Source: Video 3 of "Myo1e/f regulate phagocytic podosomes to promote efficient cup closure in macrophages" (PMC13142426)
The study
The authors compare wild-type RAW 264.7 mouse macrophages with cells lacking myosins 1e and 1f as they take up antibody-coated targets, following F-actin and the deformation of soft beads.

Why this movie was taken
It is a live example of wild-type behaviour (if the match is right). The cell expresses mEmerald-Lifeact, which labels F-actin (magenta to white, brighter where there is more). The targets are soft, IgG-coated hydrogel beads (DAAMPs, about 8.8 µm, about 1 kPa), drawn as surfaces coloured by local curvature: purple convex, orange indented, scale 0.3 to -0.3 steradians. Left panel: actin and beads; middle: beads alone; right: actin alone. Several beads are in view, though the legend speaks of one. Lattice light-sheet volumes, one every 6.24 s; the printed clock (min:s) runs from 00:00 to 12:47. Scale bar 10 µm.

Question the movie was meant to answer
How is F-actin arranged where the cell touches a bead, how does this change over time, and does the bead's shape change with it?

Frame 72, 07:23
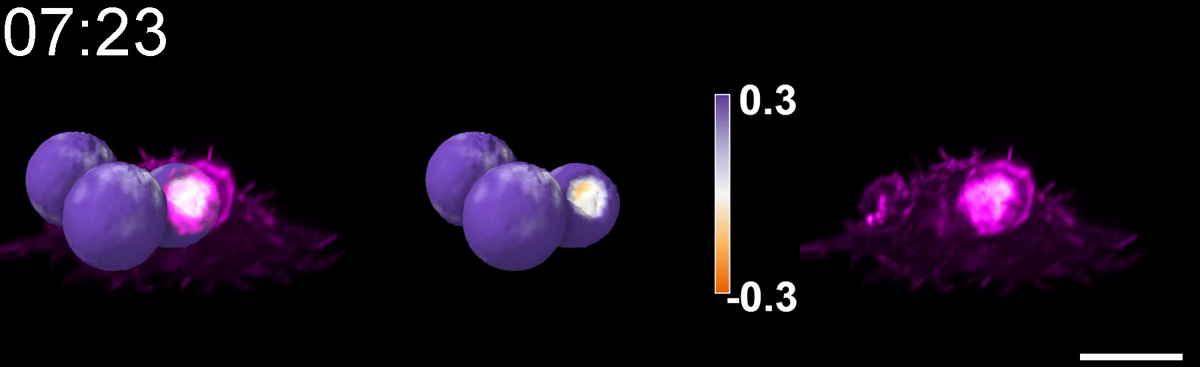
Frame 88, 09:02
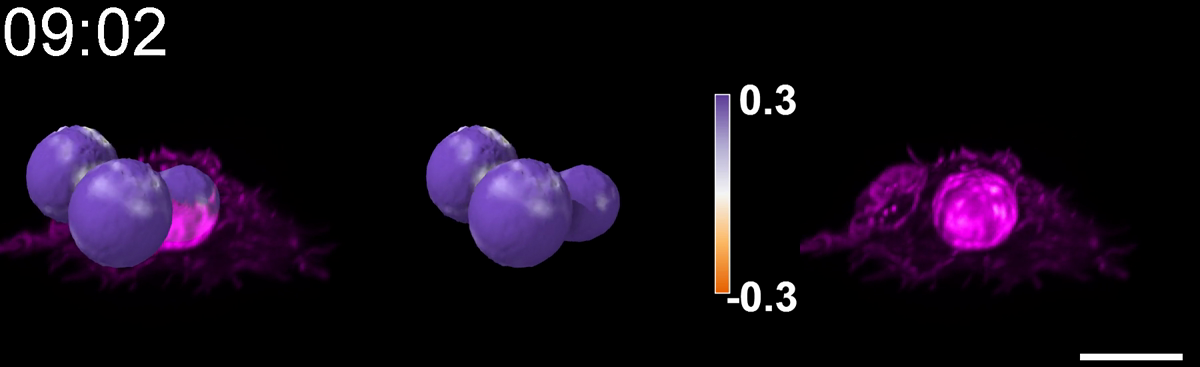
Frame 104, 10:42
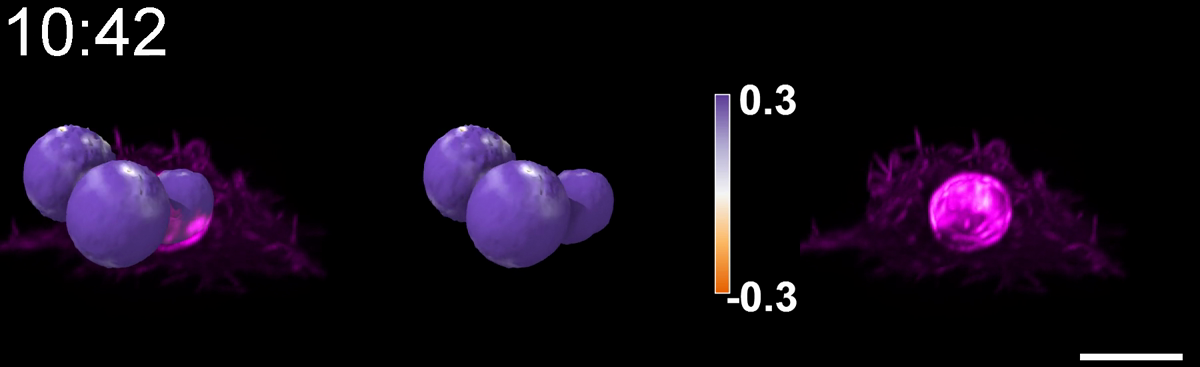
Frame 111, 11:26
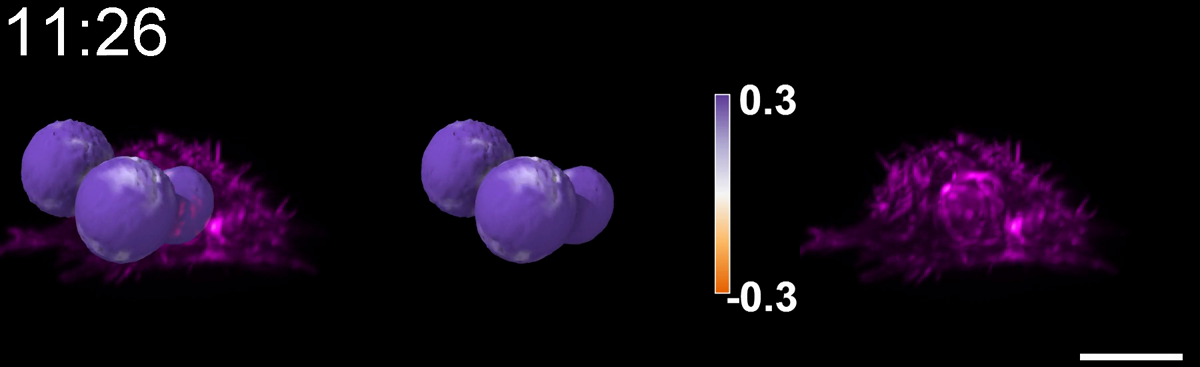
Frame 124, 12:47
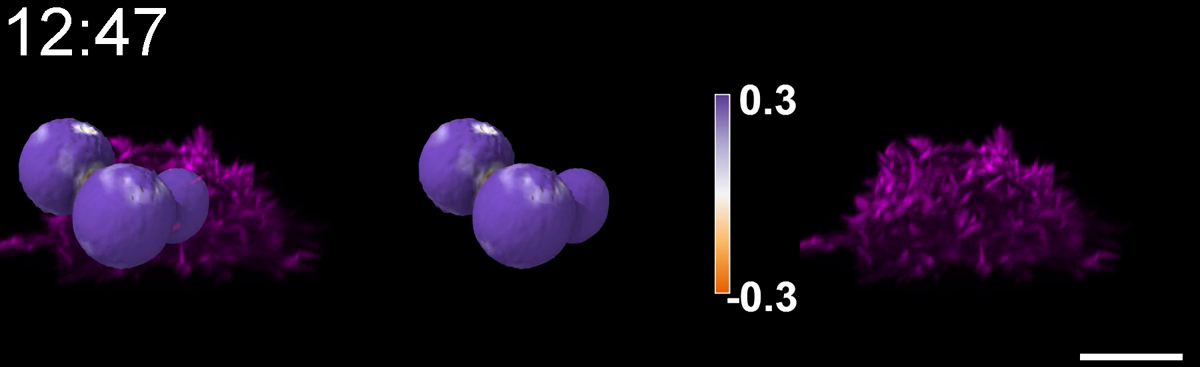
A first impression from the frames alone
Actin coats return on the swallowed bead, and the closing plug may be the first of a slowing series. Frames: Lifeact fills the cup opening at about 07:23, falls to a faint shell by 07:41, peaks as a coat near 08:50, falls, peaks again near 10:55, and is nearly absent to 12:47. Established: repeated actin flashes occur on Cryptococcus phagosomes but were extremely rare on IgG-latex beads (PMC2920849). Inference: if the plug counts as a pulse, the intervals are about 87 s, about 125 s and then more than 110 s, compatible with a weakening excitable actin system rather than a fixed clock. A large, soft, previously squeezed cargo may favour it. Sealing is unproven, so an open cup remains possible.

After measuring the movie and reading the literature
Actin shell returns twice around a swallowed bead
In one macrophage, after the actin cup had closed over a soft antibody-coated bead, an actin shell formed over the bead's visible surface and faded twice within about four minutes.

What is missing comes first. This is one bead in one cell, the display values are not raw, and nothing tests whether the phagosome is sealed. The one other movie that runs past closure, a blurrier knockout, shows no coat in about 4.5 min; the other wild-type movie stops about 30 s after its opening fills.

Within those limits the observation holds. The actin ring closes into a bright plug (07:23-07:29), which fades to a faint shell by 08:13. A shell over the visible bead surface then peaks at 08:50, fades slowly, and a second peaks at 10:55 and collapses in about half a minute. Disc signal runs 96, 252, 110, 258, then below 80. The bead more than doubles over the troughs both times, while 0 of 18 same-size discs elsewhere in the cell rise even 1.3-fold. The rest of the cell dims as the bead brightens. The left bead's contact region brightens slightly near the first coat but dims at the second. Partial red saturation makes peak heights approximate.

The proposed slowing, weakening series is not supported. The coats are of similar height and last about 48 and 52 s. The plug is one-sided, so it may not belong; without it there is one interval, 125 s, longer than the final 112 s of quiet.

The best reading is actin flashing on a new phagosome (about 75%). A cup still open and advancing again remains possible, but no hole shows in the coats and no neck on the bead.

The bead's visible height falls about 10% during the first coat and stays down. Squeezing is untested, and much speaks against it: no second fall, no recovery, a partly hidden bead, a steady control bead that still correlates weakly with the coats, and gradual shrinkage already reported for such beads. An apparent rebound was a fitting artefact.

The paper reports the closing cap. Its montage of this event ends at 08:06, before the first coat, and its other wild-type figures opened, 3 and 4, show no fully enclosed coated bead.

Repeated flashes are known on Cryptococcus phagosomes and, in cited work, on latex beads and Listeria, but were extremely rare on small IgG beads. What is left as new is a single example of two prompt coats on a large soft IgG bead. Whether size, softness or IgG matters is untested.

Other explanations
1. Cup still open and advancing again: about 15%. For: this bead site gained and lost actin before (about 60-160 s); sealing untested. Against: the earlier cup was an open ring, the coats show no hole, and no neck appears on the bead.
2. Display scaling, focus or overlying ruffles: about 4%. For: antiphase dimming and red saturation. Against: 0 of 18 control discs follow, frame maximum is not fixed, round bead outline.
3. One slowing series including the plug: about 10%. For: repeated large rises. Against: similar coats, different plug geometry, too few intervals.
4. Coats squeeze the bead (a consequence, not an exclusive rival): about 15-20%. For: a 10% height loss coincides with coat 1, frames 81-89. Against: coat 2 brings no second step, nothing recovers when the coats vanish, the bead is partly hidden and perspective is uncontrolled; and gradual shrinkage after engulfment is already described and tentatively put down to osmosis.
5. A limited actin pool shared across the cell: would explain the dimming, not separable from rendering; the left contact region brightening near coat 1 speaks against a simple version.

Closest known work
Nearest opened: PMC2920849, repeated transient actin cages on Cryptococcus phagosomes in RAW and other macrophages; mean flash 285 s, median three per 18 h; extremely rare on latex beads, IgG-coated (3 µm) or not. Same: repeated actin coats around a phagosome. Different: here within four minutes of closure, about 50 s each, on one 8.8 µm soft IgG bead. It cites Liebl & Griffiths 2009 (flashes on latex-bead phagosomes) and Yam & Theriot (Listeria), neither opened.
PMC8585483 (opened): RAW cells, IgG DAAMPs, lattice light-sheet; gradual, monotonic bead compression after engulfment. Same cell and cargo type; no recurrent coat in the passages read.
PMC7744523 (opened): phagosomal F-actin lost after internalisation and rebuilt only in Syk-knockout HL60 cells, complement route. Same: loss then return. Different: receptor, cell, genotype.
Poirier et al. 2020 (flashes deforming phagosome contents) is from memory and was not returned by searches: a lead only.
Left as new: one example of two prompt coats on a soft IgG bead.

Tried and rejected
Circle fits suggested that the bead re-expanded when coat 2 collapsed (35.2 to 40.7 px, frames 110-111). Visible height did not (76.8 to 78.3 px), so that rebound was dropped as a fit artefact of a partly hidden outline. Sagitta radii also vary by depth, so the size of the shrinkage is uncertain. The front-bead fit failed late; the left bead's radius was steady at about 48-50 px, though its detrended correlation with the coats was -0.51 against -0.68 for the swallowed bead, so the correlation alone is not evidence of squeezing. Weakening (height, width), repeated frames, display gain and a cell-wide pulse (control discs) were tested and rejected.

